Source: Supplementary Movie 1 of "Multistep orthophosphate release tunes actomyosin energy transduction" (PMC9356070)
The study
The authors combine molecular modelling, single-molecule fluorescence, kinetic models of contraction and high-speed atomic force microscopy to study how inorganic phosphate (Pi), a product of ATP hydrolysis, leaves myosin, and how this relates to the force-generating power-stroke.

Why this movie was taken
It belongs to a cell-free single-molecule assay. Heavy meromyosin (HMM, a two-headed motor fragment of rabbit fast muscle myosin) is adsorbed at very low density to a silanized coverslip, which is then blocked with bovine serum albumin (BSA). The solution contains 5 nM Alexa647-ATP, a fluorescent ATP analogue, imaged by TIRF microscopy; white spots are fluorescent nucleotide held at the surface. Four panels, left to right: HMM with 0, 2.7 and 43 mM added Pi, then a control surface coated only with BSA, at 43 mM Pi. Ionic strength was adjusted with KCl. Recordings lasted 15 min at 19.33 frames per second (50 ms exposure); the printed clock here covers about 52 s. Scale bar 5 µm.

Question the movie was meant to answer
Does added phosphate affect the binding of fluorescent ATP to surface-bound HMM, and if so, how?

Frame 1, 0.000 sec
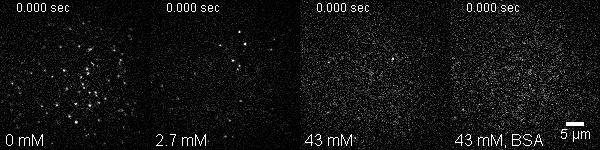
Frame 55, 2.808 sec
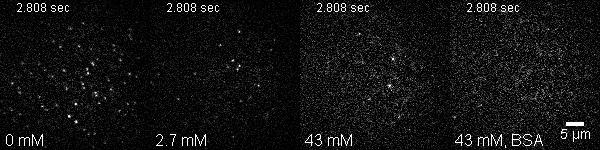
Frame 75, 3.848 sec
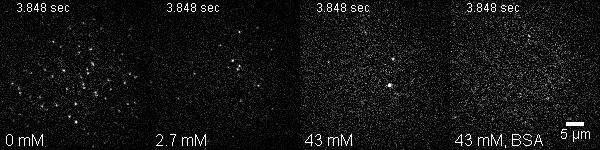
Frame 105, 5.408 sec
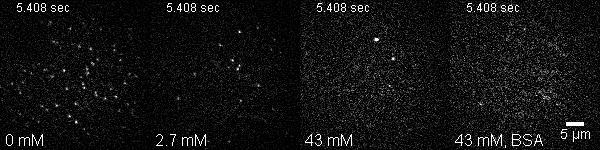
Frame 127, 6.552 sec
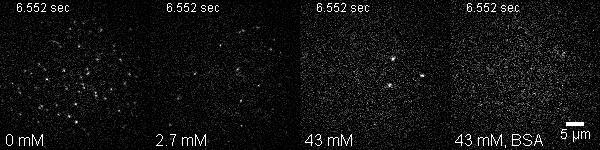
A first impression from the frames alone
Pi lowers the number of nucleotide arrivals far more than it shortens their stay, and the drop fits millimolar competition. Frames: clear arrivals of at least 0.5 s were about 97, 29, 8 and 11 (0, 2.7, 43 mM, BSA), while median dwells, cut by the movie's ends, were about 8 s (0 mM) and 6 s (2.7 mM). Inference: if active motor numbers are equal and BSA is taken as background, the fall at 2.7 mM corresponds to half-inhibition near 1 mM for simple one-site competition. That would leave only one or two specific events at 43 mM, as seen. If Pi had removed only a short-lived class of binding outside the pocket, the median dwell at 2.7 mM should have risen; it did not. So Pi may act on long and short events alike, for example at the empty pocket or on a shared entry path. One field per condition keeps unequal motor density open.

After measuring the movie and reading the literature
Phosphate reduces fluorescent ATP binding to surface-bound myosin
In one field per condition, about a third as many fluorescent ATP molecules landed with 2.7 mM phosphate (42 against 124) and almost none above background at 43 mM, a drop the authors already plot over ten phosphate levels; whether each motor binds less often or fewer motors are usable is not settled by the movie.

Cause comes first because it is untested: there is one field per condition, no washout and no independent count of motors. What follows is about four fields, not about all myosin.

Seen: with detection scaled to each panel's noise, 124, 42, 7 and 9 molecules arrived for at least half a second at 0, 2.7, 43 mM phosphate and on BSA. Over five thresholds the 2.7 to 0 mM ratio is 0.31-0.41. Injected spots are found at least as well in the phosphate panels, so missed spots do not explain it. Median stays, 6.5 and 7.5 s at that threshold, match the reader's near-equality, but the ratio is only bounded to 0.55-1.73, and at a looser threshold to 0.34-1.16.

Measurements against the reader: the arrival ratio is not steady, 0.14-0.26 in the first half of the clip and 0.50-0.63 in the second. At loose thresholds BSA has more events than 43 mM HMM. In the authors' 15-min fits the slow rate at 2.7 mM is 0.114 against 0.051 per s, halving the mean stay in my calculation; this is the reader's own refutation test, although neighbouring concentrations do not show it.

The finding is in the source. The clip is the first 50 s of videos plotted in Fig. 2, where spot number and all dwell phases fall over ten phosphate levels. A referee raised active-site competition and the authors agreed for the slow phase, adding sites outside the pocket from vanadate-blocked controls. A cited 2008 paper has the empty-pocket idea as its title (not opened). Ensemble work on actin-bound S1 reports competition with Ki 10-20 mM.

The '1 mM one-site' fit should be dropped. The three concentrations shown give Ki 0.92 mM without misfit; all ten published points give 3.65 mM and reject one site, p=0.002 (counts read off the figure).

Slower or fewer motors? Re-binding at the same spot gives ratios of 0.66-1.11 with ranges spanning 0.26-2.8, which decides nothing. Events per hotspot average 14.3 where uniform slowing predicts 13.0-13.3, leaning weakly to fewer usable motors. The ten-event rule for hotspots also steepens the published curve: in simulation halving the rate removes 65-79% of hotspots. Loss to background at 43 mM in both published series still argues for a real phosphate effect.

Conclusion: a real and already plotted drop, with a quantitative reading that the full titration does not support.

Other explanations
1) Fewer usable motors in some flow cells. For: counts are non-monotonic (about 16 hotspots at 1.3 mM, 24 at 5.4 mM; a series-2 5.4 mM point left out by the authors). Events per hotspot stay at 14.3 on average in eight Pi levels (control 14.8), whereas uniform slowing predicts 13.0-13.3 (+-0.3, before the control's own uncertainty; hotspot numbers read from the figure), which leans to fewer hotspots rather than slower ones. Same-spot re-binding, expected about threefold rarer if motors are slowed, has a 2.7/0 ratio 0.66-1.11, 95% ranges spanning 0.26-2.8; after 5 s 0.42-0.77, spanning 0.03-1.86: undecided, and BSA also shows re-binding. Against: loss to BSA level at 43 mM in both series. Contributes 0.6; sole cause 0.1. 2) Competition only at the active site (a referee's reading). Against: fast phases fall too and also with vanadate-treated heads (Fig. 3); residual open pockets weaken this. 0.15. 3) Loss of a short-lived class only: against, the ATPase phase also falls. 0.03. 4) Faster release at 2.7 mM, the reader's own refuter: Table S1 gives k_ATPase 0.114/s against 0.051/s, and my mean dwell falls from 6.8 to 3.4 s. The clip's dwell range cannot exclude part of this. At 0.3, 0.7 and series-1 5.4 mM k_ATPase is 0.057-0.060/s, which suggests fit instability. 0.15 as a real contributor. 5) Detection or display artefact: against by injection. 0.03. 6) Specific effect of swapping KCl for phosphate; ionic strength was matched by design. 0.1.

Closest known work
Nearest opened: PMC9356070 (the source): same data and fall, same reading as competition, with a wider titration and auxiliary sites. Left as new: only that the one-site, about 1 mM description fails on the full titration, and that the ten-event rule steepens Fig. 2b; both are re-analysis, not biology. PMC5814585 (opened, passages): stopped flow on actin-bound S1, Pi as competitive inhibitor of ATP binding with Ki 10-20 mM; differs in actin, method and affinity. PMC7806905 (opened, passages): same group's assay, phases and off-site Alexa-ATP binding; no Pi titration in the passages read. PMC7932973 (searched inside, no match). Not opened, no PMC copy found: Amrute-Nayak et al. 2008, 'Inorganic phosphate binds to the empty nucleotide binding pocket of conventional myosin II', known here only by title and by the referee's citation.

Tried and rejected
Fixed grey threshold (misleading). Wide-disc chance estimate for re-binding (too high), replaced by displaced-arrival controls. Re-binding as a density test: too few events. Events-per-hotspot test: leans to fewer motors but rests on counts read from a figure. Literature search for Debold 2011 and Amrute-Nayak 2008 full texts: not found. Earlier statement that the reader's 8 and 6 s medians were not reproduced is withdrawn: with blink closing they are.

